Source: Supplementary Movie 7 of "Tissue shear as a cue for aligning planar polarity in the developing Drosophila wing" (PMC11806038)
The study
The authors film the epithelium of the living Drosophila pupal wing and ask how mechanical stress and cell movement relate to planar polarity and to the junctional behaviour of the core polarity protein Frizzled (Fz).

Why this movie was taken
It compares cell movement in two proximal-posterior wing regions, both with dumpy RNAi (nub-Gal4), which reduces an extracellular matrix protein attaching the wing to the cuticle. Left: unablated control. Right: 'PD-shear', filmed immediately after laser ablation; the method is two 50 x 5 µm rectangles, 70 µm apart, cut perpendicular to the proximal-distal (PD) axis. Grey signal is Fz::sfGFP at cell junctions. Coloured dots mark tracked cells, coloured by their starting row along the image y-axis; trailing lines show their paths. Colour does not report speed. By the paper's convention, proximal is left and anterior is down. The printed clock is hours:minutes after pupal formation, 16:00 to 18:00; nine frames, about 15 min apart. No scale bar is visible. The long bright line in the right panel is not explained.

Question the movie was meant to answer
How do the rows of cells move over two hours in each region, and does the movement differ between control and ablated tissue?

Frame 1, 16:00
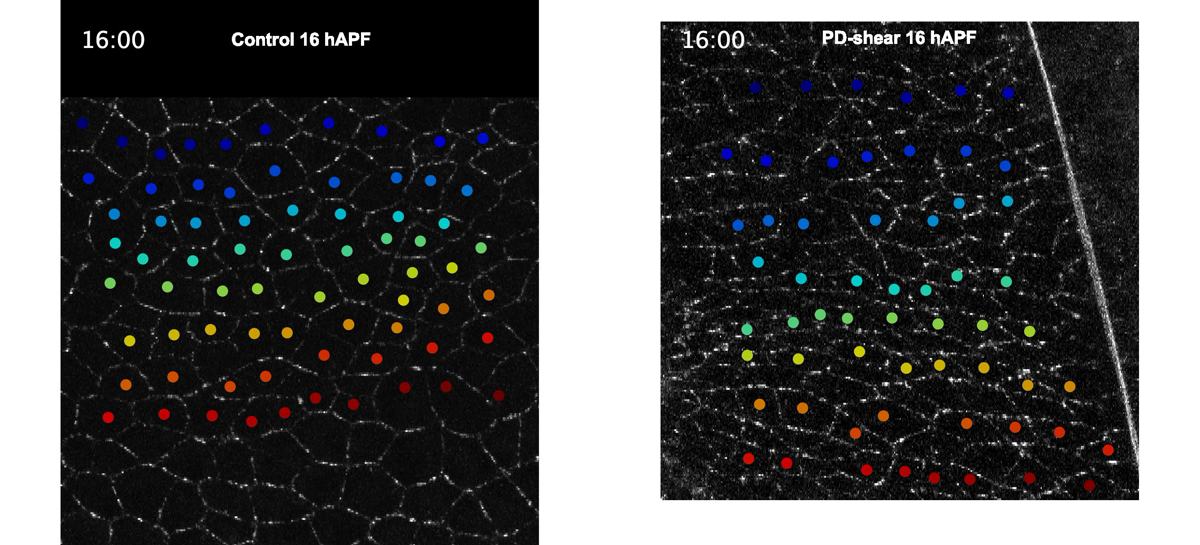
At this stage the pupal wing blade is two epithelia, dorsal and ventral, each one cell thick and held apart as the wing inflates (PMC10897427); the frames follow the junctions of one. Its cells are bound by adherens junctions, so forces and movements pass from neighbour to neighbour. Fz, sorted with its core-pathway partners into junctional clusters, helps give each cell a polarity axis in the plane. In normal wings the hinge starts contracting from about 16 h (PMC7617321), and Dumpy-dependent attachment of the margin to the cuticle supplies the counterforce that PD elongation needs (PMC4574473). With dumpy knocked down in both regions, that anchorage is weakened. The cuts probably alter how neighbouring tissue pulls on or restrains these cells, and tracking whole rows will show whether they travel together or slide past one another, which is shear.

At the start the two regions already differ. Control cells are broad polygons of modest elongation, outlined by punctate Fz::sfGFP. The PD-shear cells look narrower and stretched along the PD axis, most clearly toward the anterior. This could be rapid deformation after cutting, or a difference in region, depth or wing that predates it; normal wing cells are also largely PD-elongated at 16 h (PMC7617321), and no pre-cut frame separates these. The noisier right image also prevents comparing Fz amounts. The tracks have no trails yet, so movement is still unknown.

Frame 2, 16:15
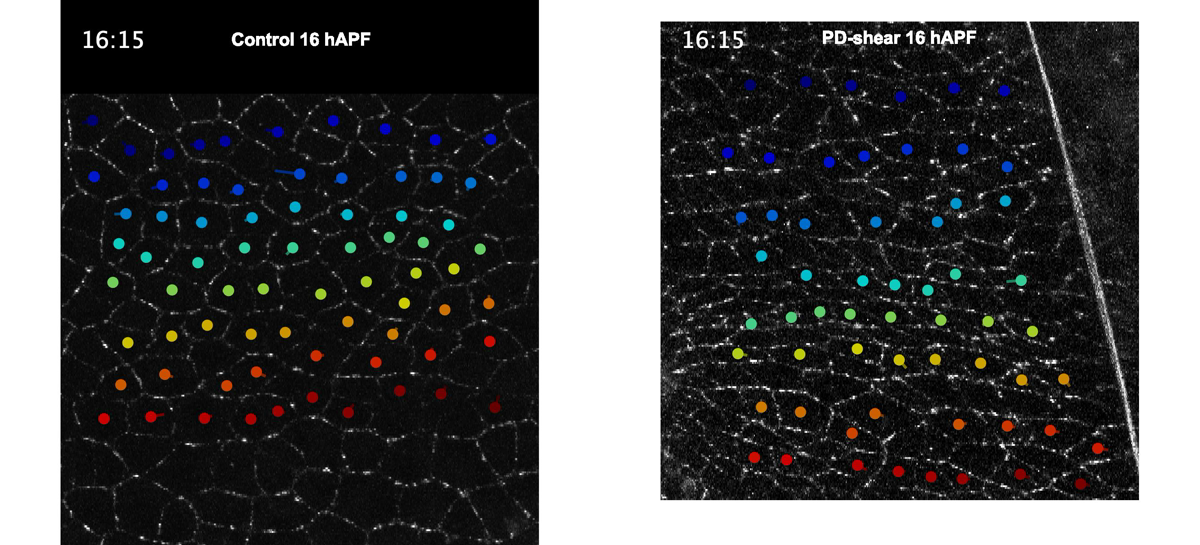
The control epithelium has begun to shear gently along the PD axis. Posterior rows mostly move distally, while middle rows barely shift and anterior rows move proximally, so their short trails point opposite ways. Whole-field drift would carry every row the same way, so this difference suggests a real velocity gradient across the AP axis. Most cells travel only a fraction of a cell length. One posterior cell appears to jump farther than its neighbours, perhaps because its shape changed or its dot was placed differently.

In PD-shear tissue, the most posterior and many anterior cells edge proximally, while several middle cells move slightly distally. These displacements are near tracking error, so they do not yet show a stronger shear than in the control. The cells remain narrow and PD-aligned.

Reduced anchorage may allow uneven proximal pull to displace rows differently, with junctions transmitting and resisting the sliding, but forces are not measured here. The control is evidently not a stationary baseline.

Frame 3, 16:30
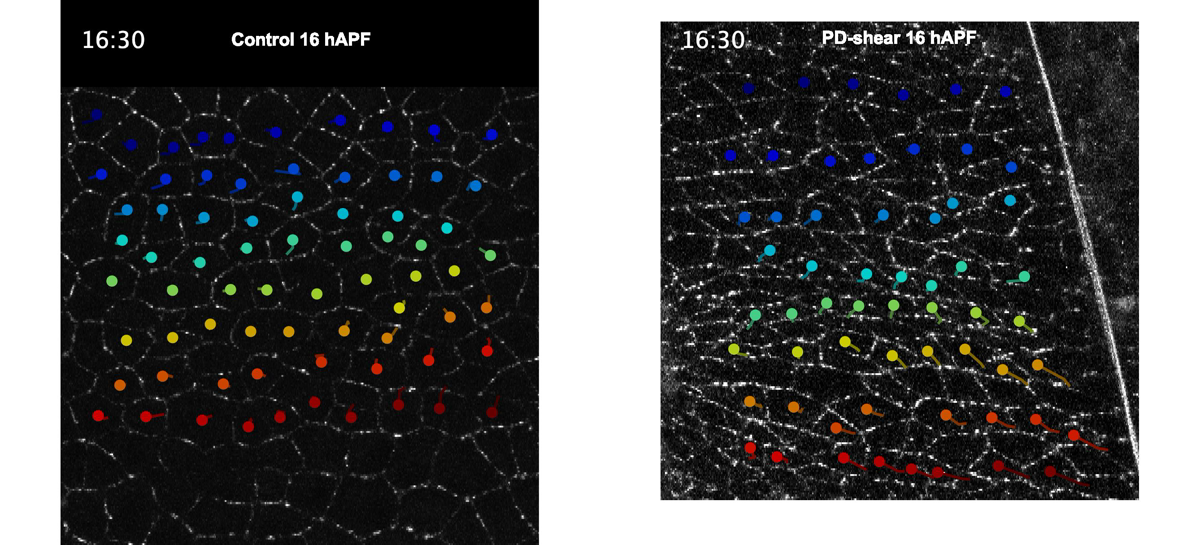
The PD-shear tissue now shears clearly. Anterior rows flow proximally and somewhat posteriorly, by up to roughly half a cell length, while posterior rows barely shift, mostly slightly distally. The middle rows form the transition, turning from posterior-distal to posterior-proximal movement. The small proximal shift of the most posterior row in the first interval did not continue.

Within the anterior rows, distal cells travel farther than proximal ones, so this tissue also shortens along PD. Movement sped up after the first 15 minutes, which fits slow flow better than elastic recoil, usually over within seconds to minutes. Probably proximal contraction is drawing in anterior cells whose distal restraint is weakened, while junctional coupling drags the middle rows along. Wound contraction is an alternative, and the cuts are not identifiable here.

Control cells show only a weak PD gradient. Their largest displacements are in distal-anterior cells, which move anteriorly, so the PD sliding is now stronger in the ablated tissue.

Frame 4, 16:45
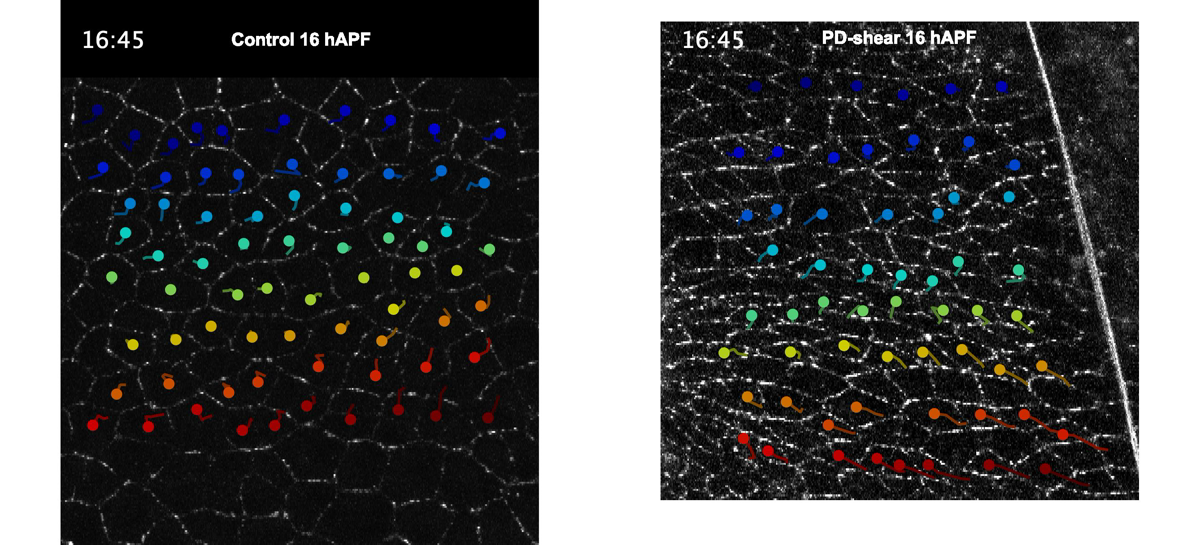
In the PD-shear tissue the rows keep sliding past one another, but more slowly. The two anterior rows move proximally again, though most cells cover less ground than in the previous interval, while many posterior cells edge distally. Between them, the row just posterior to the fast ones has largely stalled at its distal end while its proximal cells still advance, so the sliding now concentrates farther anteriorly. This also limits the earlier note: PD shortening is not uniform, since this row lengthens slightly. A decelerating flow suggests that viscous drag and junctional coupling are balancing the pull, or that the pull is fading. One middle cell's distal jump, unmatched by its neighbours, is probably placement error.

The control sheet mainly widens, by about 4% along AP in this interval: posterior rows shift posteriorly and anterior rows anteriorly relative to the field, whose common AP drift has been removed. Distal-anterior cells are also drawn proximally. This need not be an effect of dumpy loss: normal wings at 16–18 h divide and rearrange mainly along AP and then grow wider, before hinge tension takes over (PMC7617321). Weakened PD tension could favour the same spreading. PD sliding remains weak. The cells stay PD-elongated in the ablated tissue and polygonal in the control.

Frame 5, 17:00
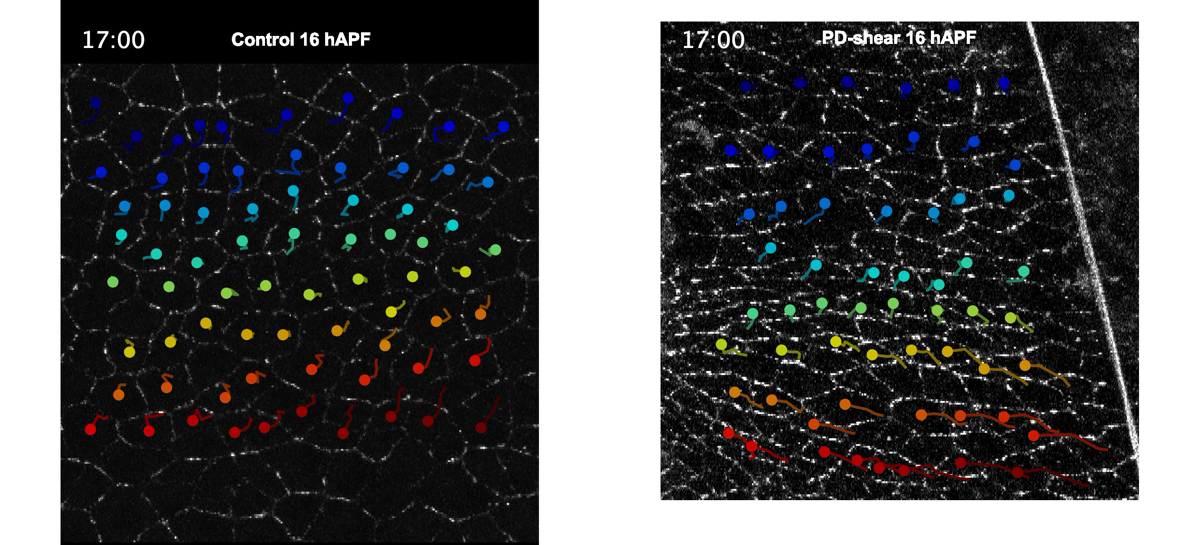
The PD-shear tissue speeds up again, so the slowing at 16:45 was a lull and not the pull fading. All three anterior rows now move proximally, including the row that had stalled, and its distal cells lead. Rows farther posterior barely move, and the boundary of sliding shifts back posteriorly.

Shear is strongest distally. There, anterior cells cover about twice the distance of their proximal row-mates while posterior cells edge distally, whereas at the proximal end most rows drift the same way. Anterior rows therefore shorten by about 5% along PD, and the two most posterior rows lengthen slightly, near tracking error. A simple proximal tug on a passive sheet would make the proximal cells lead, so active shortening within the tissue, or a push from the distal side, probably contributes as well. Neighbours stay in order within rows, consistent with intact junctional coupling.

Control cells continue their slow AP spreading, with weak PD sliding in the same sense: posterior cells distal, anterior cells proximal. Ablation may therefore amplify a gradient already present, though the regions may differ.

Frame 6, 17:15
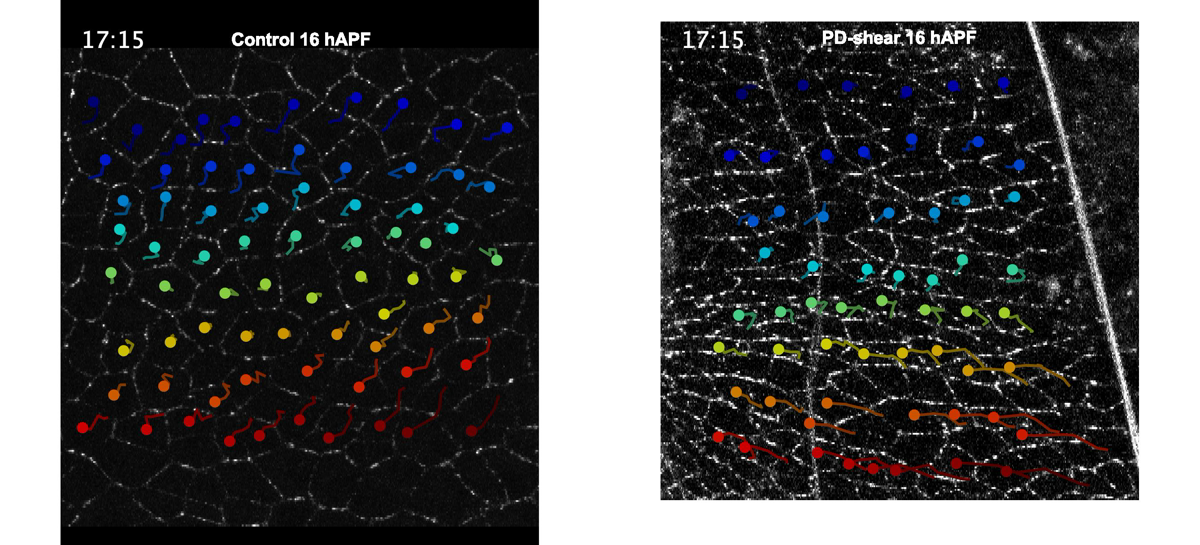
In the PD-shear tissue the anterior rows slow to less than half their previous speed, while the proximal flow spreads posteriorly. The middle rows, which barely moved before, now travel proximally at least as fast as the anterior rows, and several cells turn back from earlier posterior-distal paths. The next row posterior still edges distally and the most posterior rows hardly move, so whole-field drift cannot explain this. Sliding now concentrates in the mid-field, the anterior rows move almost as a block, and the shear across the field as a whole weakens. Junctional coupling could have carried the motion across rows with delay, although contraction beginning within the middle rows would look similar. The most anterior row now moves more evenly along its length, while the yellow-labelled row still shortens distally.

The control sheet shears more strongly: posterior rows move distally, anterior rows proximally, with a smooth gradient between. Over this interval its gradient is at least as steep as that in the ablated tissue and about as strong as its own at 16:15, so "weak PD sliding" no longer describes the control. What still distinguishes the ablated tissue is larger accumulated, more one-sided anterior displacement.

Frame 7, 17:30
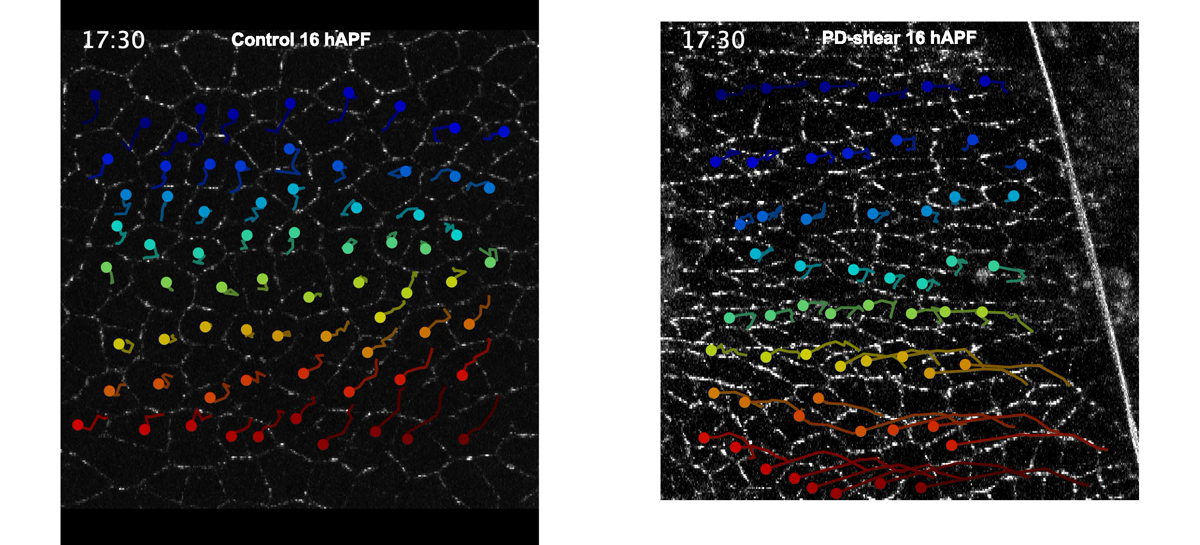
The PD-shear tissue undergoes its largest shear so far. The distal cells of the two most anterior rows surge proximally and anteriorly, several times farther than most posterior cells, while their proximal row-mates move modestly; the distal half of the yellow-labelled row surges too. The two most anterior rows shorten along PD by roughly a fifth, much of it at one place in each row where a wide gap between tracked cells closes; cells there must have narrowed, rearranged or left the plane, unless some tracks slipped. The junction pattern itself shifts the same way, though probably less far than the tracks.

Even the posterior rows now turn proximal, and the most posterior row moves about twice as far as the rows just anterior to it. Spread from the anterior side by junctional coupling would fade posteriorly, so a second pull, or some shared drift, is needed. Drift alone cannot explain it, since the most distal cells in the next two rows barely move, stretching those rows. A fresh contraction or distal release may drive the anterior burst; wound closure remains possible. Anterior cells look broader and less PD-stretched, as shortening predicts, though focus or rounding for division may contribute.

Control PD sliding nearly lapses, leaving slight AP spreading, so the match at 17:15 was transient.

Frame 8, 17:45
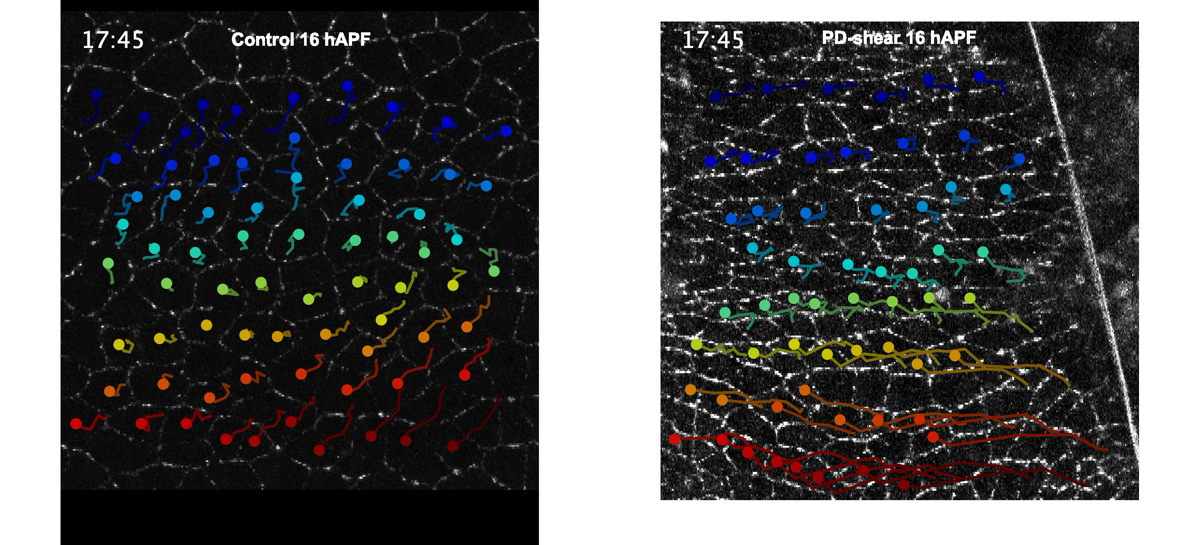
The anterior burst in the PD-shear tissue has subsided into a steadier, graded proximal flow. The anterior rows still move fastest, the middle rows more slowly, and the two most posterior rows show almost no net motion, so the separate proximal shift of the posterior edge at 17:30 has ended without reversing.

The pattern within rows has also changed. In the two anterior rows, the most proximal cells now match or lead their distal row-mates, so these rows stop shortening and lengthen slightly, as a proximal tug would predict. The green-labelled middle row still shortens, with its distal cells leading. The source of deformation thus appears to vary between rows and over time. Anterior and middle cells also shift posteriorly toward the nearly stationary posterior rows, reversing the anterior deflection and slightly narrowing the tissue along AP; a sideways pull or tissue tilt could do this.

Control cells resume weak PD sliding, with several posterior cells moving distally and most anterior-edge cells proximally, while slight AP spreading continues. The ablated tissue again shears more strongly.

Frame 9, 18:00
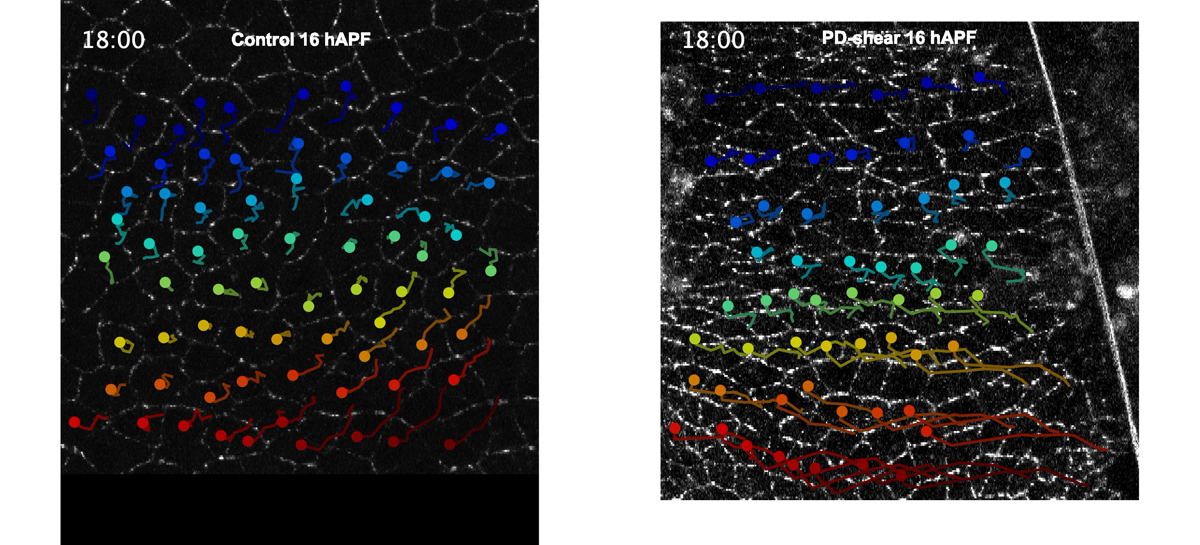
The proximal flow in the PD-shear tissue nearly stops, so the steady flow at 17:45 did not last. Most anterior cells make little PD progress, apart from two distal cells in the second row. The distal cells of the two middle rows turn back distally, possibly because the tissue partly relaxes as the pull fades. Anterior and middle rows still shift posteriorly toward posterior rows that move little, slightly narrowing the AP spacing; tissue tilt remains possible.

The control now slides more at its anterior edge, where several cells move proximally while middle rows barely move. Farther posterior, proximal cells drift proximally and some distal cells move distally, slightly stretching those rows.

Over two hours both tissues sheared, but the PD-shear distal-anterior cells travelled roughly three cell lengths proximally, against about one in the control, while its posterior rows moved little, apart from the most posterior one. Across the anterior half, row displacement changes about three times as steeply along AP as in the control. Ablation may have amplified the shear, in bursts; junctional transmission is plausible but unmeasured, and regional differences and the missing pre-cut frame limit the inference. Tracks alone do not show whether Fz polarity followed.

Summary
The pupal wing epithelium moves as a sheet because junctions couple its cells. Elsewhere, hinge contraction against Dumpy-dependent anchorage tenses and reshapes it (PMC4574473); here dumpy RNAi probably weakens that anchorage in both regions. The control still deformed: by 18:00 its anterior cells had moved proximally and about as far anteriorly, posterior cells distally and posteriorly, so it sheared gently while widening by about a fifth along AP. Normal wings also divide and rearrange along AP at this age (PMC7617321), so the widening need not come from dumpy loss. Its sliding was strongest at 16:15 and 17:15 and lapsed at 17:30.

The PD-shear tissue, with narrower, PD-stretched cells from the start, sheared more. Anterior rows flowed proximally by 16:30, slowed at 16:45 and sped up at 17:00. At 17:15 they slowed again while middle rows joined, as delayed coupling or local contraction would predict. The anterior burst peaked at 17:30, eased at 17:45 and nearly stopped by 18:00. This irregular course over two hours argues against elastic recoil alone. A proximal pull on tissue freed distally is possible, but distal cells often led, so local contraction or wound closure may contribute; closing wounds elsewhere pull on the tissue between two cuts (PMC7617321).

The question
The movement differs clearly; its cause is only partly answered. At 18:00, control trails form a smooth gradient: distal-anterior cells ended up to about one cell length proximal, posterior cells a fraction of one distal. In PD-shear tissue, distal-anterior cells travelled about three cell lengths proximally, their proximal row-mates one to one and a half, and posterior-middle rows almost nothing. Shear was concentrated in the anterior half, where it was about three times as steep as in the control. The frames at 16:30, 17:00 and 17:30 show this building. The control is not static: its shear was the stronger at 16:15 and at least matched at 17:15. Ablation probably amplified the shear; in the study's 28 h movies, PD cuts also gave anterior-led proximal shear, while their uncut control moved almost uniformly. Still, one region each, no pre-cut frame and different starting cell shapes leave regional differences possible. Fz polarity cannot be judged here.

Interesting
1. The two most anterior PD-shear rows shorten by about a third along PD by 18:00, yet the anterior rows barely spread apart along AP. Cells may be shrinking apically, leaving the plane, or tilting with the tissue. Shortening is fairly certain; its size is less so, because about half came in the 17:30 jump, where tracks may overshoot. Area loss is uncertain. Segmenting cells in 3D stacks would test this.

2. Proximal motion reverses its gradient posteriorly. The most posterior PD-shear row shifts proximally, mostly between 17:15 and 17:30, and stays there, while rows just anterior to it move less. A second pull, perhaps from a wound or margin, could act there. Moderately sure; wider fields including both cuts would show its source.

3. Flow comes in bursts, with lulls at 16:45, 17:15 (anterior rows) and 18:00. Pulsed actomyosin contraction or intermittent release from the cuticle could cause this. Whole-pupa movement is less likely if the bright line, which stays still while cells pass, belongs to the cuticle; a similar line crosses uncut tissue in another movie, so it is probably not a cut. Low confidence, given 15-minute sampling. Faster imaging with a myosin reporter and a cuticle reference, in several wings, would distinguish them.

